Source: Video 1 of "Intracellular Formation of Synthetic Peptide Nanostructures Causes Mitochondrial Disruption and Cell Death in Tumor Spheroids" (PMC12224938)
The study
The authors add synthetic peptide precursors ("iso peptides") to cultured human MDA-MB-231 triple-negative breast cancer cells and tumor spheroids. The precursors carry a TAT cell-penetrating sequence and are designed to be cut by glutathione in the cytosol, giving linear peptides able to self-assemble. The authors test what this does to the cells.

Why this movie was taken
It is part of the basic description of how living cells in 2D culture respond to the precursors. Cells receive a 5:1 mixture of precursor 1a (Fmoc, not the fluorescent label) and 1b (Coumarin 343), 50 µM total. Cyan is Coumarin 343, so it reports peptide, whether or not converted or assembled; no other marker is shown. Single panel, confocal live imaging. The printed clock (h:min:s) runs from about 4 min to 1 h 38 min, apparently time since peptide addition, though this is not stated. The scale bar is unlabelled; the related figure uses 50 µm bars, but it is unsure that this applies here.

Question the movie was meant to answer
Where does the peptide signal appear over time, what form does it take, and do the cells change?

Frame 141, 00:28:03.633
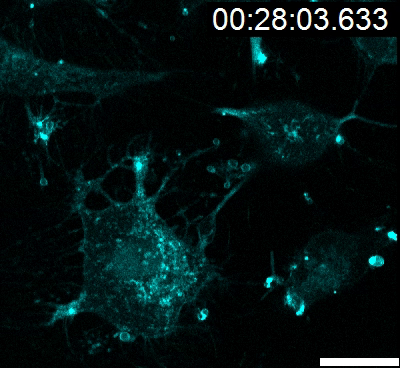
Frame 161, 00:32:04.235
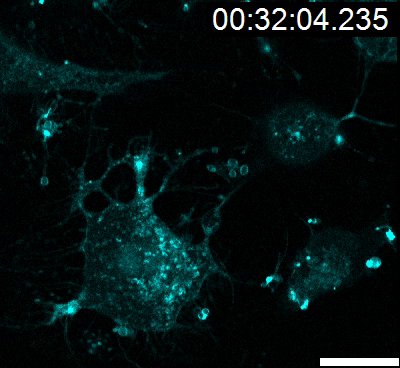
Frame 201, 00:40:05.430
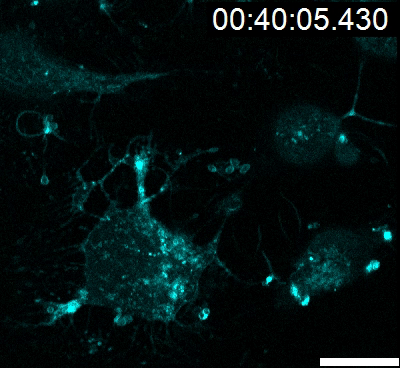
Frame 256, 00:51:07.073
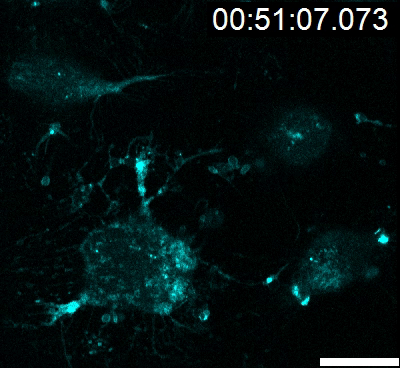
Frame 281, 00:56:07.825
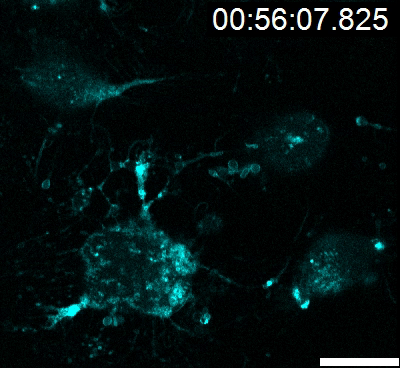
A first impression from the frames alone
Thin rods and curved filaments appear outside the cells, mostly between about 33 and 46 min. Frames: a short straight rod lies beside the large-nucleus cell's edge at 33-38 min. Thin curved lines appear in the gap toward the third cell at about 40 min, and short strokes lie below the neighbour at about 44 min. They do not look like taut tethers and come and go. Inference: they may be recoiled membrane tubules from broken tethers, or extracellular peptide fibres. Fibres would be striking, because assembly is designed to need cytosolic glutathione, so they would imply glutathione or product leaking out, or assembly of uncut peptide.

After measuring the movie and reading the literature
Peptide-labelled threads wave outside dying cancer cells
Flexible threads labelled by the peptide are present outside cells by 22 to 23 minutes, earlier than claimed, and may be tubules of cell membrane drawn out by the peptide rather than peptide fibres, but no membrane dye was used to tell the two apart.

What cannot be decided comes first. No membrane dye, no live control peptide and no cell-free precursor was filmed, and in none of the movies did a thin thread become a hollow tube. What the threads are made of is inferred.

What is seen: threads outside the cells are real. One curve in the gap at 40 min stands at 17 grey levels where adjacent minutes read 2-4. One rod by the third cell swings about a fixed punctum from 22-23 min for about half an hour, so threads begin before the claimed 33 min. Counts do not confirm a peak at 33-46 min: 4 of 14 time points, against 5 of 17 before and 5 of 15 after. The control hits were 2, 6 and 1, so an excess over control appears only from 33 min, which leans towards the first reader, and there are fewer late (2 of 37). With one image a minute, moving threads seem to come and go, and parallel strokes may be copies of one thread. Elsewhere in the field, puncta carry curved tails in the first two images, but the gap had none in the first three, and those tails may lie on cells not yet labelled.

Threads recur in both other movies with a peptide channel. In Video 2, two clusters of puncta carry hollow bodies, one a balloon about 7 um across with a bright wall and dark lumen; at one cluster, rings and threads are seen together. Other puncta there carried threads alone. Basic peptides draw tubules in pure lipid vesicles within minutes. I therefore favour, at about even odds, peptide-coated membrane tubules, with retraction fibres and a broken tether adding later ones. Fibres or precipitate formed outside without leakage remain a serious rival; the medium stability and TEM data weaken it but were not done with cells in medium. Leakage of glutathione or product is least favoured because threads start early; no leakage marker was filmed.

The paper shows similar objects in Fig 3a and reads them as fibrillar structures growing from round areas in the cytosol into the surrounding space. It does not, in the passages read, discuss extracellular threads or hollow tubes. Figs 5 and 6 and several SI images were not opened.

Verdict: real threads, unproved timing, undecided composition. If they are tubules, this is a known effect of basic peptides met around living cells, and some of the live evidence for internal fibres would need rereading. A membrane dye with 1c imaged live from time zero, and precursor in cell-free medium, would decide.

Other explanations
A. Peptide fibres or precipitate outside or on cells, without leakage (about 28%). For: tails on bright puncta from the first image; linear 3a:3b aggregates above 9.2 uM in DPBS/DMSO, below the 50 uM precursor dose. Against: 1b reported undegraded in DMEM, though the sample was centrifuged and only soluble peptide read; 1a:1b formed no fibres by TEM under conditions similar to those for 3a:3b in DPBS/DMSO, not in medium with cells. Cell-free live imaging: none found.

B. Fibres from leaked glutathione or leaked product (about 5%). Against: the rod predates the claimed onset and tails exist on puncta in the first minutes. For: excess over control in the gap appears only from tp33. The movie has no leakage marker.

C. Retraction fibres and recoiled tethers of shrinking cells, labelled by peptide, as the main source (about 15%). For: taut fibres at retracting edges and one tether that breaks at about 10 min are visible. Against: tails at 0-3 min precede visible retraction. Very likely contributes some later threads.

D. Artefact (about 2% for existence). Frame repetition and possible copies affect numbers and the come-and-go look.

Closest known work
Nearest: PMC1790702 (opened). R9 and penetratin make thin tubes in giant lipid vesicles without metabolic energy; thin tubes enlarge; tubes, vesicles and aggregates coexist. Same: basic peptides, minutes, thin and wide bodies together. Differs: model vesicles, inward tubes, no TAT precursor. Left as new, if the tubule reading holds: outward threads around living cancer cells given a self-assembling TAT precursor.
PMC2276244 (opened): penetratin, also dye-labelled, tubulates fluid vesicle membranes; model membranes only.
PMC13013439 (opened): enzyme-triggered peptide nanofibres at vesicle membranes, citing pericellular fibres on cancer cells; nearest for the fibre rival, other trigger.
PMC12338662 (opened): cationic histones cause vesiculation and blebbing of live endothelial membrane under a lipid dye; no threads in the matched passages.
PMC11348069 (opened): R9 on bilayers; search words for tubules, protrusions and budding had no match.
PMC13103641 (not opened, abstract): curvature by R9, modelled.
Ten searches at most, open literature only: older live-cell work on arginine-rich peptides may be missed.

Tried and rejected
Whole-field and gap filament counts: sign-flipped controls gave nearly as many hits before tp33, because moving edges and threads also leave ridges, so no time course is claimed. First rod tracker used a wrong base and returned zeros; corrected. Copy test inconclusive (0.45). One script failed on a type error and was rerun. Upper-left ring first taken for a balloon is a loop. Claim 'outside cells from the first minute' dropped: 0 of 3 gap time points at tp0-2 and early tails may lie on unlabelled cells. Scale: bar 79 px, unlabelled; about 20 um would suit a nucleus of roughly 60 px, but no Video 1 lengths in um are given.

